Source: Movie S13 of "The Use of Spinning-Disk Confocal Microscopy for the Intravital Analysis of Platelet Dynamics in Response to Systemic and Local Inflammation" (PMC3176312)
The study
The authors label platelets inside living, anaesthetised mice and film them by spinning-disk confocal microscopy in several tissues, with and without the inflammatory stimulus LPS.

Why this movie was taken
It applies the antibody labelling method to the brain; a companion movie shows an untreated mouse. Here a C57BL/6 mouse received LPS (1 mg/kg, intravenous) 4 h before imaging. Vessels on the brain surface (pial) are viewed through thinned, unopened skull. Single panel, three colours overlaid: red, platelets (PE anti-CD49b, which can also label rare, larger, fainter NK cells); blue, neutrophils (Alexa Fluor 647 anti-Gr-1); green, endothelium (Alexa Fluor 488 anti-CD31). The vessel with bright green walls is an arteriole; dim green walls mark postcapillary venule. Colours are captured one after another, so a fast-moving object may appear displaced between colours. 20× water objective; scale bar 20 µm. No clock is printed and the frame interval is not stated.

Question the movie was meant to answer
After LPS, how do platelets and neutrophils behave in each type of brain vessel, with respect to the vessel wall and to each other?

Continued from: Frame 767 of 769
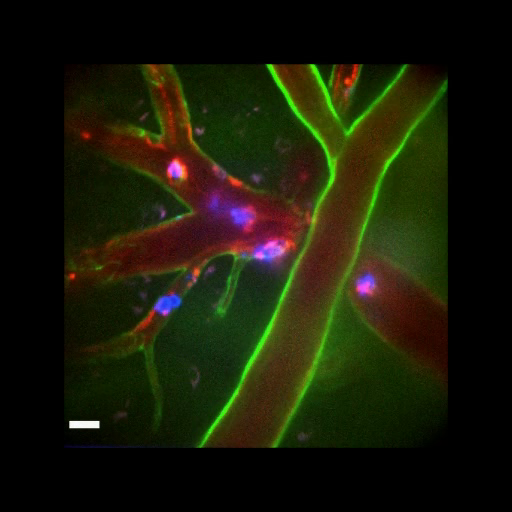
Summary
Four hours after LPS, the inflamed pial venule holds neutrophils against continuing flow, some of these retain platelets, and one neutrophil is seen travelling through. Times are frame numbers because no interval is given; each distinct image is held for about six frames.

Neutrophils are already attached at frame 1. The upper, wall, narrow-branch and beyond-arteriole cells hold their places through 767. The junction row creeps: its upstream cell moves about 9 µm downstream and dims, and its middle cell closes on the lead cell by about 500. A further neutrophil probably jammed behind the narrow-branch pair near 435, squeezed past it by about 483, left the branch by 519, advanced stepwise along the venule wall to the wall neutrophil (561), paused, and passed beneath the arteriole near 591. A similar rounded cell appears beyond the arteriole from about 669 and moves slowly downstream; it may be the same one.

Most platelets pass in changing streams. The upper neutrophil keeps CD49b on its body while its downstream platelets come and go. The row carries durable CD49b that strengthens to about 435, then thins. The cell beyond the arteriole gains CD49b by 255, loses most by 351–363, then regains it. Dense patches near the junction repeatedly disperse, so no persistent thrombus forms there. From about 160, platelets stay in the narrow branch beside a faint Gr-1 body downstream of the nearly bare pair. Selectins and integrins could explain these contacts, but were not tested.

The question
The movie answers this partly. In venules, neutrophils arrest on the wall or creep, one rolls or crawls through, and several retain platelets, reversibly in at least one case. Most platelets on the open wall are transient, although a few linger or possibly creep.

In the arteriole, I saw no arrested leukocytes or lasting platelet adhesion; points at its wall (for example 417, 459, 603 and 627) were brief. Fast platelets there blur, so short contacts could be missed.

Platelet–neutrophil association is convincing where CD49b persists, but overlap in depth remains possible. The companion movie of an untreated mouse shows no clearly arrested neutrophils in the venule lumen and few lasting platelet contacts, which fits an LPS effect; one animal in each condition cannot prove it.

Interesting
1. Arrested neutrophils differ in platelet retention: the upper cell keeps a rim, while the narrow-branch pair stays nearly bare. Activation state, local shear or platelet access could explain this. The difference is clear; its cause is not. Blocking P-selectin or PSGL-1 and measuring local flow would help, with isotype and CD41 controls for antibody binding.

2. The platelet group in the narrow branch and the faint Gr-1 body beside it shift slowly downstream together, by several micrometres, and both survive the passage of the travelling neutrophil. That favours platelets held on, or by, a creeping cell over slow flow alone. The shared movement is fairly certain; whether the same platelets stay is not. Faster imaging, sparse platelet labelling and flow tracers would separate exchange from adhesion.

3. A faint body with weak Gr-1 appears on the far venule wall by 465 and stays through 767, shifting only a few micrometres. An NK cell or Gr-1-low monocyte is possible: a common Gr-1 antibody clone also binds Ly6C, present on monocytes (PMC4220669), although the clone used here is not stated. Its presence is fairly certain, its identity low-confidence. NK1.1 and Ly6G labelling or Cx3cr1-GFP mice could test this.

